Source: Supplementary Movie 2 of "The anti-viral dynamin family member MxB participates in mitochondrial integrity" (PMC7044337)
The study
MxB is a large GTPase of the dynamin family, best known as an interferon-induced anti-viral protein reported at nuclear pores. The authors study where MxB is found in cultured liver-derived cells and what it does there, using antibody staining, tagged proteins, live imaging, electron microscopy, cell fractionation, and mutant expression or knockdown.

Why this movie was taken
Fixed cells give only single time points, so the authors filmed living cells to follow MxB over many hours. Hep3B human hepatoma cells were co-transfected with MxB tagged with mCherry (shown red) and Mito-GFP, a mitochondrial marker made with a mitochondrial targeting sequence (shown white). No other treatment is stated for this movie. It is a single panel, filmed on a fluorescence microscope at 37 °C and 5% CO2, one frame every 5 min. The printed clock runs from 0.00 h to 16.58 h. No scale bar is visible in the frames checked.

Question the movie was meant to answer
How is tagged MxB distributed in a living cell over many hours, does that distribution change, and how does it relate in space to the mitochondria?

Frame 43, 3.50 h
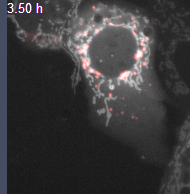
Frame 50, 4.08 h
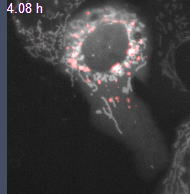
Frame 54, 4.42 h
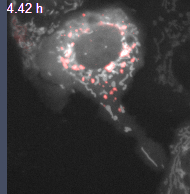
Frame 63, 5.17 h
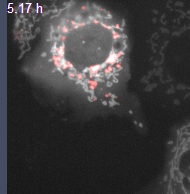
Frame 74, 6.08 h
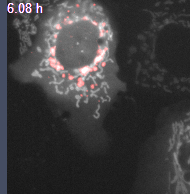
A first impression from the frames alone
Large MxB assemblies acquire a Mito-GFP-rich core with an MxB-rich rim. Seen: early foci (1.4-1.8 h) carry little extra Mito-GFP, but from about 2.3 h the largest have whitish centres edged by MxB-dominated margins, and separate tubules are not resolved inside. The flat bodies keep this look to about 10 h. Inference: MxB could engulf or clamp a cluster of mitochondria, or an MxB assembly could trap unimported Mito-GFP. These mean different things: one is organelle capture, the other sequestration of mitochondrial precursor protein. Saturated mCherry over a bright GFP background, or bleed-through, could mimic a core, but the late gain of GFP makes constant bleed-through alone less satisfying.

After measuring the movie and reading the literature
MxB clumps gain mitochondrial GFP; rim is artefact
In one filmed cell, large clumps of the antiviral protein MxB beside the nucleus gain a green mitochondrial reporter over about an hour and lose it as they fade; the red rim around a white core comes from overexposed red display, and the movie cannot say whether the green signal is packed mitochondria, reporter that was never imported, or partly leak between colour channels.

In one cell, MxB gathers into foci at 1.4-1.8 h, and the largest flatten against the lower nuclear edge until about 10 h. The first reader saw white cores edged in red and asked whether MxB encloses mitochondria or traps unimported reporter. The controls that would decide this (single colours, TOM20, untargeted GFP) do not exist for the movie.

The rim is not biology. The movie adds red to grey, and red is at its ceiling inside the bodies, so apparent red there is exactly 255 minus the grey value. Bright grey under saturated red looks like a white core with a red margin. The published red channel for this cell shows solid bars. Engulfment loses its only evidence.

The gain in the GFP channel is there, in 1 of 1 cell. Bodies were 1.15 times as bright as matched perinuclear positions at frames 18-20 (4 body-frames), 1.5 times by frames 36-43 (38 body-frames), and near that to frame 125, while matched positions stayed flat from frame 24. GFP and MxB around the nucleus begin unrelated and become coupled (correlation 0.72). In 3 of 3 tracked bands GFP rose and fell with MxB. Movie 3 is weakly consistent only: its bodies are mostly no brighter than nearby mitochondria, and I ran no rotated control there.

Bleed-through is not excluded. Among small unsaturated foci, GFP excess per unit red rose from about 0.16 to 0.37 near frame 36, which fits a real gain, but fell to 0.18 later, and it depends on how dim the surround is. Red-GFP lag is best at zero, and core mCherry is saturated.

What is the GFP? Body and GFP share an outline, no tubules are resolved inside, a non-mitochondrial pool is visible in the nucleus, and no bright clump remains in the one band that reaches zero red. I favour co-assembly of non-imported reporter (about 40%), over packed mitochondria (30%) and crosstalk (27%). This is inference.

The paper prints the coincidence in Fig. 2b but describes only puncta associating with mitochondria and dissolving, and leaves surface versus interior open. MX2 condensates (cited), MxA condensates and yeast precursor stores are known. I found no report joining MxB bodies to a mitochondrial precursor. The practical point is a caution: in this cell Mito-GFP signal at MxB bodies need not mean mitochondria.

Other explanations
1. A dense cluster of mitochondria at or under the MxB body, unresolved by widefield (about 30%). For: the authors report puncta along or at mitochondrial tips and clustered mitochondria in MxB-manipulated cells; large bodies are about 1.2-1.35 times the brightest nearby pixels, and in Movie 3 no brighter than nearby mitochondria. Against: shared outline, no tubules seen entering or leaving, GFP lost with MxB.
2. Bleed-through or mCherry green emission as main cause (about 27%). For: excess scales with mCherry in isolated dim-surround foci (slope 0.47, r 0.88, n=56); zero lag; co-loss; clipped core mCherry could rise unseen as bodies thicken; location confounds the small-focus timing. Against: early foci in bright surrounds show little excess, and at matched d the ratio about doubles at frame 36; red edge steepness does not rise.
3. Engulfment, an MxB shell round a GFP core (about 3%). Its only evidence was the rim; the red channel in Fig. 2b is solid.
4. Display gain or focus change as main cause: rejected, the rotated null is flat.

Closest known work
Nearest opened: PMC7044337 (source; same cell, shows but does not discuss the coincidence; what is left is its timing, its loss with MxB and the clipping origin of the rim).
Nearest idea opened: PMC10068336 (passages): yeast MitoStores hold unimported precursors in cytosolic granules; other organism, no MxB.
PMC11898759 (opened) cites Moschonas et al. 2024 (original not opened): MX2 forms nucleoporin-containing cytoplasmic condensates that lure viral capsids; different clients.
PMC9655878 (opened; abstract): the relative MxA forms reversible condensates; no mitochondrial reporter found.
PMC8457837 (opened): precursors co-aggregate in cytosol when import fails.
PMC10224399 (opened): MX2 review; puncta and the mitochondrial finding, nothing on reporter capture.
PMC6101944 (opened): MX2 and nuclear import of GFP fusions; nothing matching in passages read.

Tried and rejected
Hollow ring as real structure: rejected, equals 255-G. Blurred colour sampling: unlikely, relation holds at single pixels. Gain drift: rejected by flat null. Diffuse-red bleed-through estimates: uninformative (haze r -0.29 to 0.07; Movie 3 slopes mostly 0.5-1.2, both channels probably follow cell thickness). Strict event averages: 0 dissolutions, 1 appearance, replaced by band and fixed-angle traces. Small-focus ratio as decisive bleed-through test: dropped, confounded by surround.

